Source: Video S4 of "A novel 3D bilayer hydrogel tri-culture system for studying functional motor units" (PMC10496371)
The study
The authors build a 3D culture from three mouse cell lines to model the motor unit. C2C12 myoblasts, differentiated towards myotubes, lie on a micro-molded gelatin hydrogel; IMS32 Schwann cells are embedded in a Matrigel layer above; MN1 motor neurons are plated on top.

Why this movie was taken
It is part of the calcium imaging tests of the culture, here with acetylcholine (ACh, 10 µM) applied by bath perfusion. Cells are loaded with the calcium dye fura-2, which labels all three cell types. Left: 340 nm fluorescence, in grey. Right: the same field as the pseudo-colored 340/380 ratio; a shift towards red means higher intracellular calcium. An on-screen label marks ACh addition. The methods give a 20X objective, room temperature, 1 Hz acquisition, and 60 s baseline, 60 s ACh, then 60 s washout; how much of this the movie covers and its playback speed are not stated. No clock or scale bar is visible. The individual cells are not labelled.

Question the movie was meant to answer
Do intracellular calcium and the shape or position of the cells differ before and after ACh is added, and if so, where and when?

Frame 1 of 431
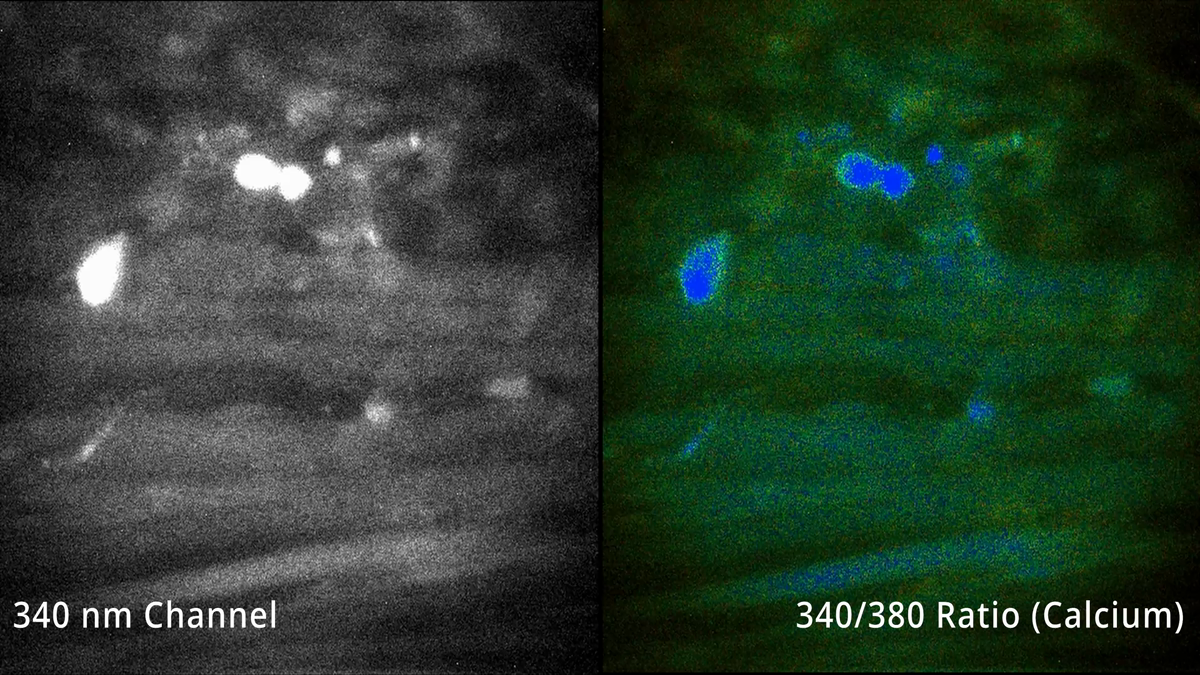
Skeletal muscle is at rest here, in a culture that rebuilds parts of the motor unit: C2C12 myotubes on grooved gelatin, Schwann cells in Matrigel above them, and motor neurons on top. The long, parallel, dim bands are probably myotubes or aligned myoblasts guided by the grooves. The compact, very bright cells, one of them tapered, could be Schwann cells, neurons or unfused or dying myoblasts; fura-2 loads them all, so brightness does not identify them.

In muscle generally, ACh opens nicotinic receptors and the inward current depolarises the membrane. The voltage sensor Cav1.1 then triggers calcium release from the sarcoplasmic reticulum through RyR1, and calcium binding to troponin permits contraction, until SERCA pumps take the calcium back up. Bath-applied ACh bypasses neuronal release, so it tests whether cells can respond, not whether the neurons have formed working synapses. Neurons and Schwann cells may carry cholinergic receptors too.

No ACh label is showing, so this is presumably baseline. The 340/380 ratio sits toward the low end along the bands, consistent with low resting calcium. It also reads low in the brightest cells, but their saturated 340 nm signal makes that unreliable. A single frame cannot show whether any cell is twitching spontaneously.

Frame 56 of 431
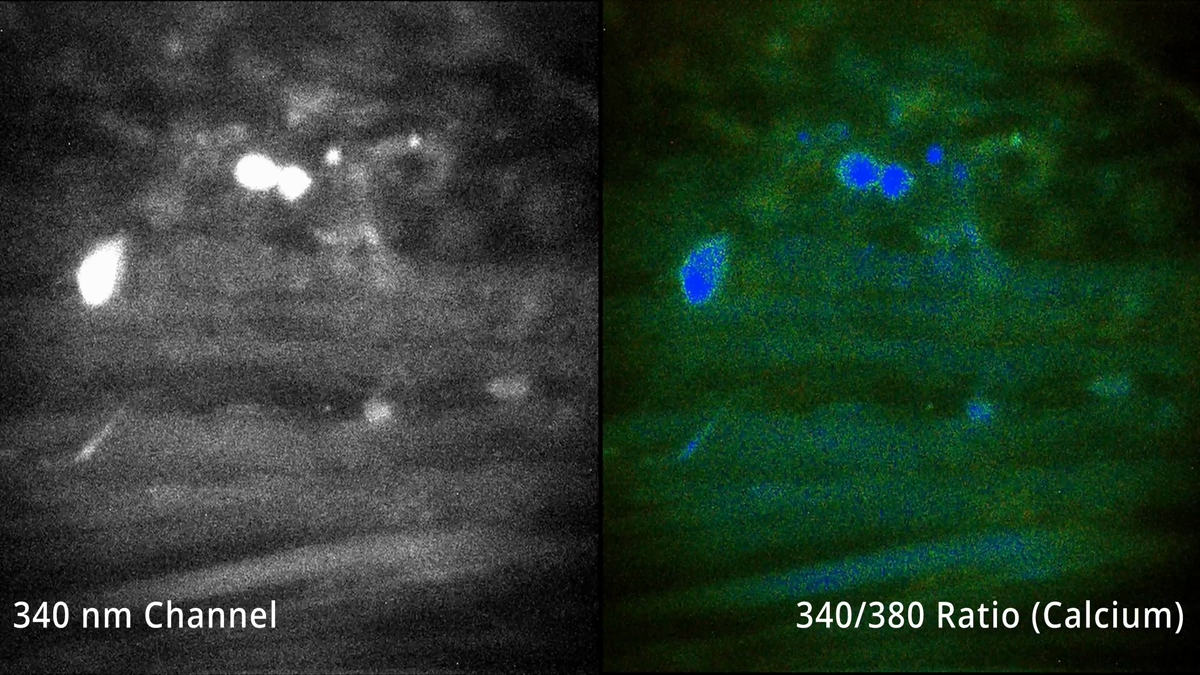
The muscle stays at rest through this interval. The myotube-like bands keep the same low 340/380 ratio and the same position, and the compact bright cells beside and above them neither move nor change shape. ACh is still not marked as added, so this is a stable baseline: resting calcium is probably being held low by SERCA and by extrusion across the surface membrane, with too little receptor or voltage-sensor activation to open RyR1 on a visible scale.

C2C12 myotubes in other cultures can twitch spontaneously once their sarcomeres mature, but no contraction or calcium wave shows here. That does not rule out single brief twitches, because a transient lasting a fraction of a second can fall between 1 Hz samples. The quiet does mean that any sustained rise or shortening after ACh would stand out against a steady background. It does not yet show whether the cells have working receptors.

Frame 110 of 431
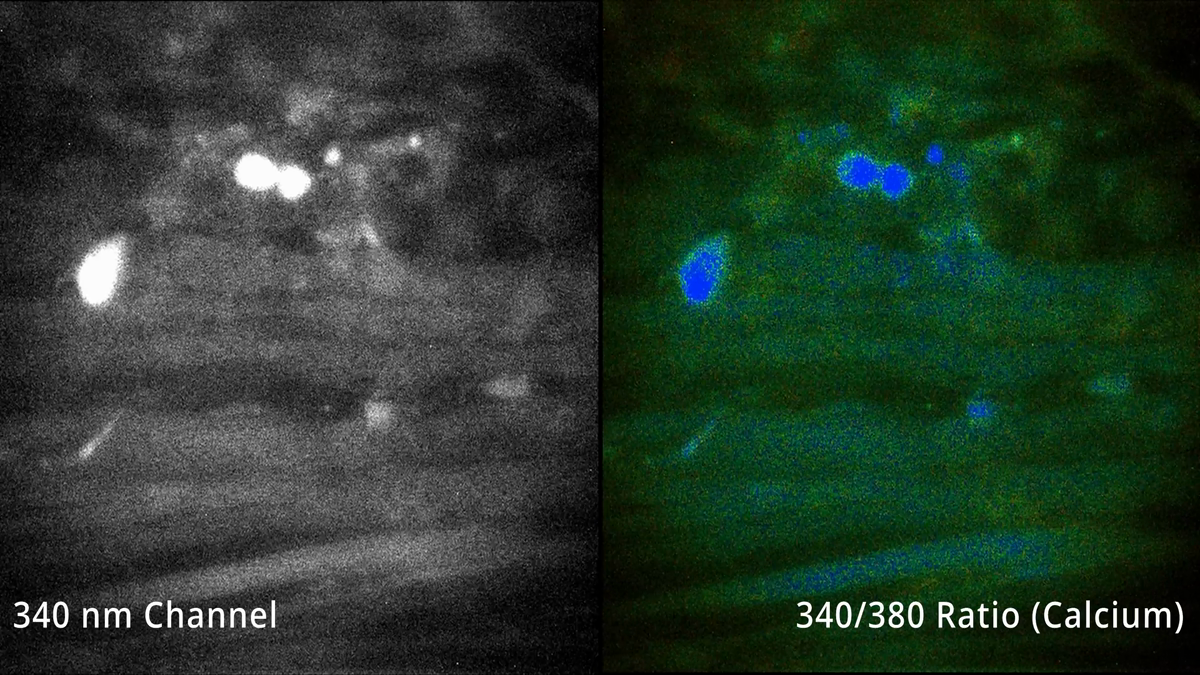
The muscle is still at rest. The myotube-like bands keep a low, even 340/380 ratio, with only pixel-level flicker, and no calcium wave spreads along them. They neither shorten nor pull on the compact cells and thin process around them, which hold their shape and place. No ACh label has appeared, so this remains unstimulated baseline.

The longer quiet period adds one thing: the ratio along the bands shows no clear upward drift. Resting calcium entry and its removal are therefore probably balanced, and repeated UV excitation and perfusion are not visibly loading the cells with calcium. Nor is there any sign that the motor neurons, if they have contacted this muscle, are spontaneously driving it, though brief or very local events could be missed at this sampling rate. The brightest compact cells still cannot be read for calcium because their signal is saturated.

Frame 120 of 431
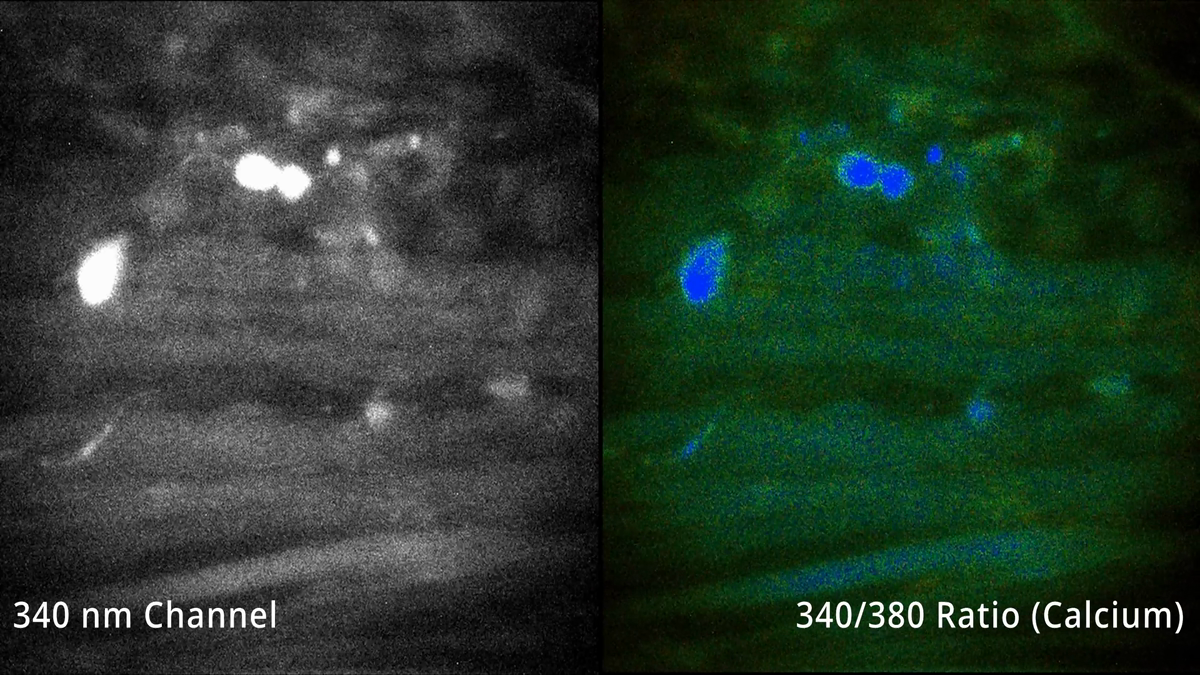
The muscle has still not responded: the myotube-like bands keep their low, even 340/380 ratio, with no calcium wave and no measurable shortening, and no ACh label has appeared. Resting calcium therefore still appears to be held steady.

The structures resting on the muscle are equally still. The thin process and the small cells at the muscle's upper edge keep their place and outline, and the faint tip of the process, which seems to come and go, varies no more than the camera noise expected for so dim a structure. Nothing here requires growth, retraction, sway or a hidden twitch. Because these loosely held cells would be dragged along if muscle beneath them shortened, their stillness supports a relaxed muscle, apart from any twitch brief enough to fall between samples.

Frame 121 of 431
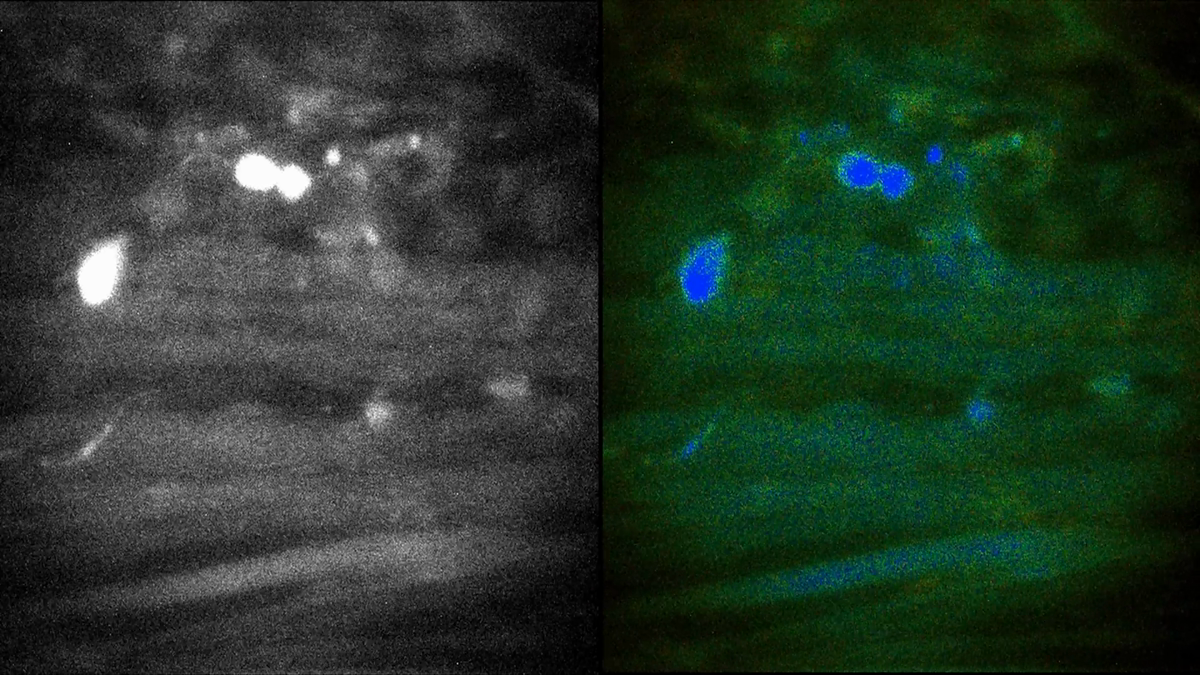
The muscle cannot be said to have done anything in this step, because the movie is still showing the same camera image as one frame before; each acquired image is held on screen for one or two frames. The myotube-like bands, the small rounded cells between them and the thin process are therefore identical, including their low 340/380 ratio.

The only difference is that the channel captions have gone, and no ACh label has replaced them, so this still reads as unstimulated baseline. The step tells us nothing new about calcium handling, and neither excludes nor supports a brief calcium release or twitch.

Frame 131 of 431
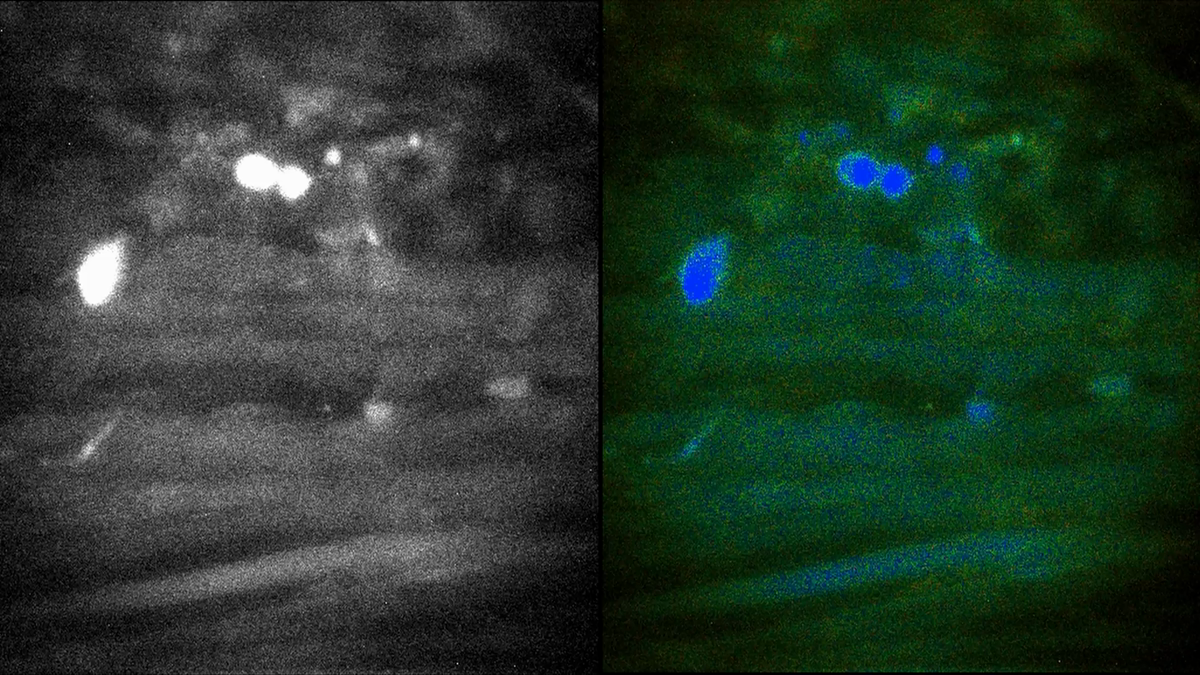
The muscle still shows no calcium response. The myotube-like bands keep their low 340/380 ratio until the last image, when the ratio reads slightly lower everywhere. The dip is as large in the dark gaps between bands as in the bands themselves, so it comes from the light reaching the two exposures rather than from cells lowering their calcium. No ACh label has appeared, so this still reads as baseline, with resting calcium entry and removal in balance.

The cells also hold still. The band edges, the large compact cells, the thin process and the small cell at the muscle's upper edge show no displacement, and changes in the faint tip of the process stay within the noise. No pull from contracting muscle is detectable on any of them.

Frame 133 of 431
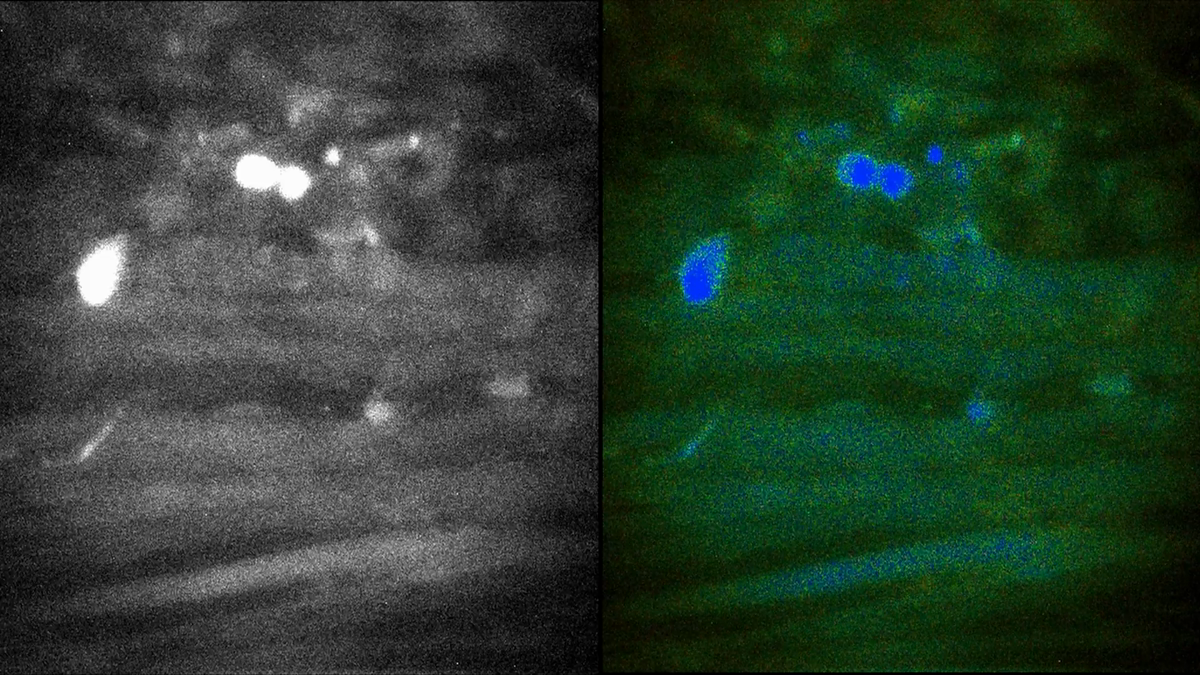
The muscle remains unresponsive over this very short step. The myotube-like bands return to their usual low 340/380 ratio and keep their edges, with no calcium wave or shortening, and ACh is still not marked as added. Calcium release from the sarcoplasmic reticulum therefore has not visibly begun.

The whole 340 nm image becomes brighter, which could be mistaken for fura-2 binding calcium. The muscle is not the source: the empty gaps between bands gain as much signal as the bands do, and the ratio does not rise, so extra light is probably reaching the camera. The small cell at the muscle's upper edge, the thin process and the large compact cells stay in place, so nothing in view is being pulled by contracting muscle.

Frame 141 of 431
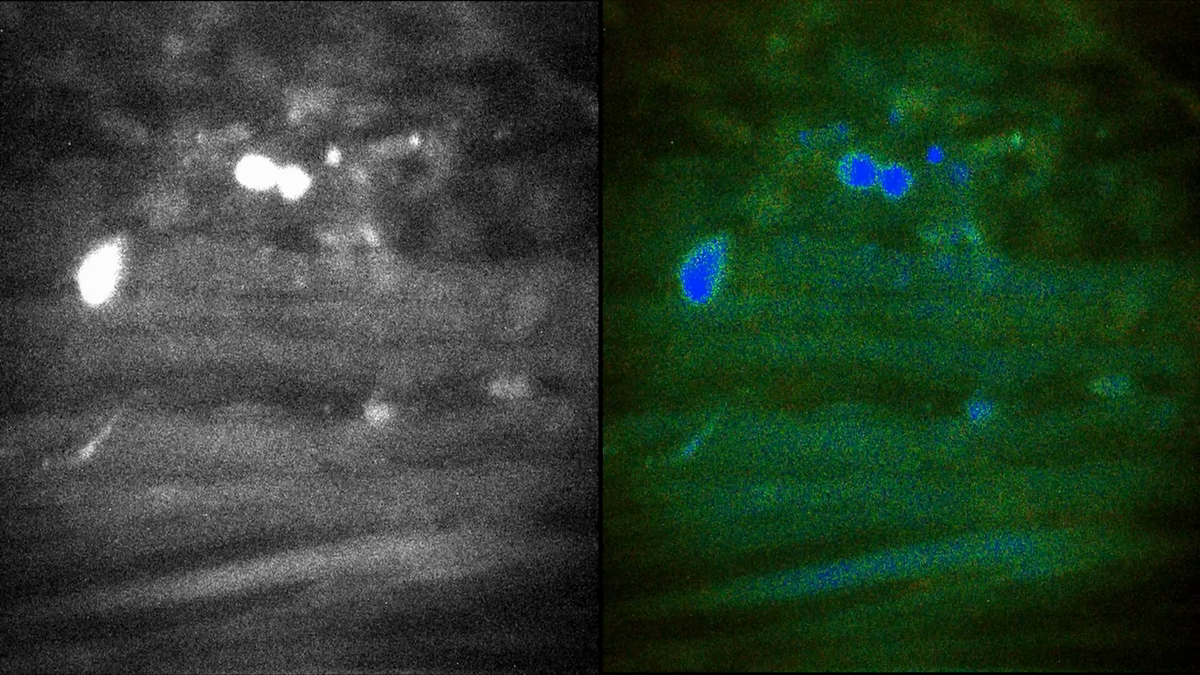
The muscle still shows no calcium rise and no movement. Its myotube-like bands stay at rest, and the thin process, the small cell at the muscle's upper edge and the paired bright cells all keep their positions. Faint structures over the muscle look more or less distinct mainly because the whole field has been brighter since frame 133.

At the last image the ratio reads slightly higher, but it does so in the dark gaps and the background as much as in the bands. Calcium release would raise it in cells first, as well as unevenly among them, so this blip is not a muscle transient; unequal stray light in the two exposures would explain it. With no displacement and no cell-specific ratio change, neither a twitch of hidden muscle nor a perfusion pulse is needed here. ACh is still unmarked.

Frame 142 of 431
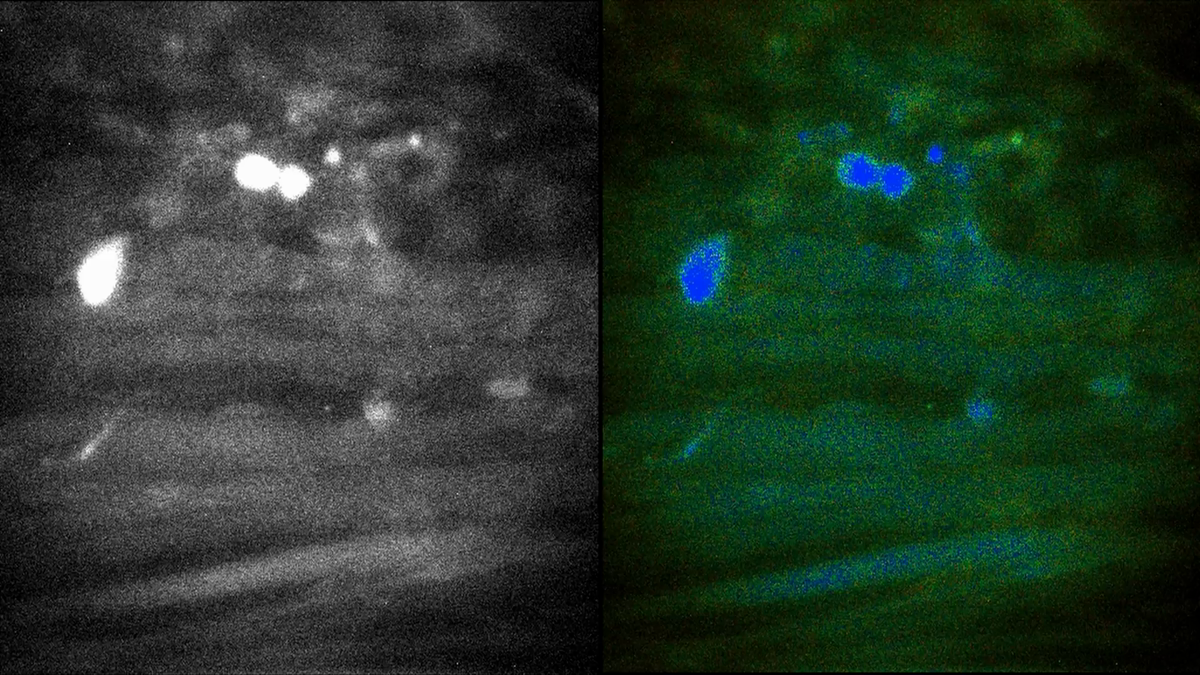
The muscle stays at rest: the ratio in the myotube-like bands returns to its usual low level in this step, and no cell moves. The 340 nm signal falls back across the whole field at once, in the gaps between bands by as much as in the bands, ending the brightening that began near frame 133.

That loss of haze explains why the oblique band, the elongated cell between the bands and the fibre-like line in the far corner suddenly look crisper. The tissue itself has not shifted in depth or recoiled, since the thin process, the upper-edge cell, the paired cells and the bands keep their positions. A real fall in muscle calcium would have lowered the ratio in cells and not in empty gel. ACh is still unmarked, so this remains unstimulated baseline.

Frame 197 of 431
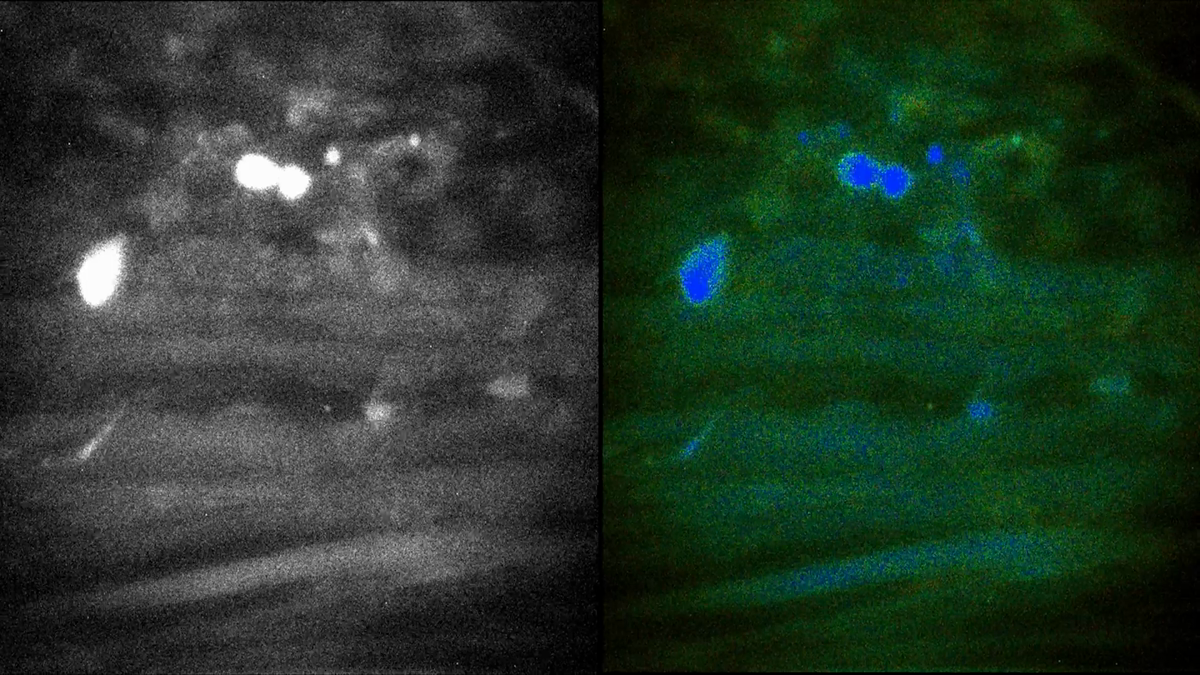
The muscle stays unstimulated and shows no calcium response over this longer interval. The myotube-like bands keep their low 340/380 ratio with no wave or upward drift, so resting calcium entry and removal still appear balanced. ACh is not yet marked as added.

The muscle is also mechanically quiet. The cell at its upper edge, the thin process, the small cells between the bands and the paired bright cells return to the same place in every image, and their apparent changes of outline do not exceed noise. The distance along the muscle between the tapered cell and the small cells stays constant to about 0.1%. In a companion culture filmed in the same way, spontaneous contractions before ACh do displace the cells on the muscle, so the absence of such movement here means that this field is not twitching on a scale the 1 Hz sampling can show.

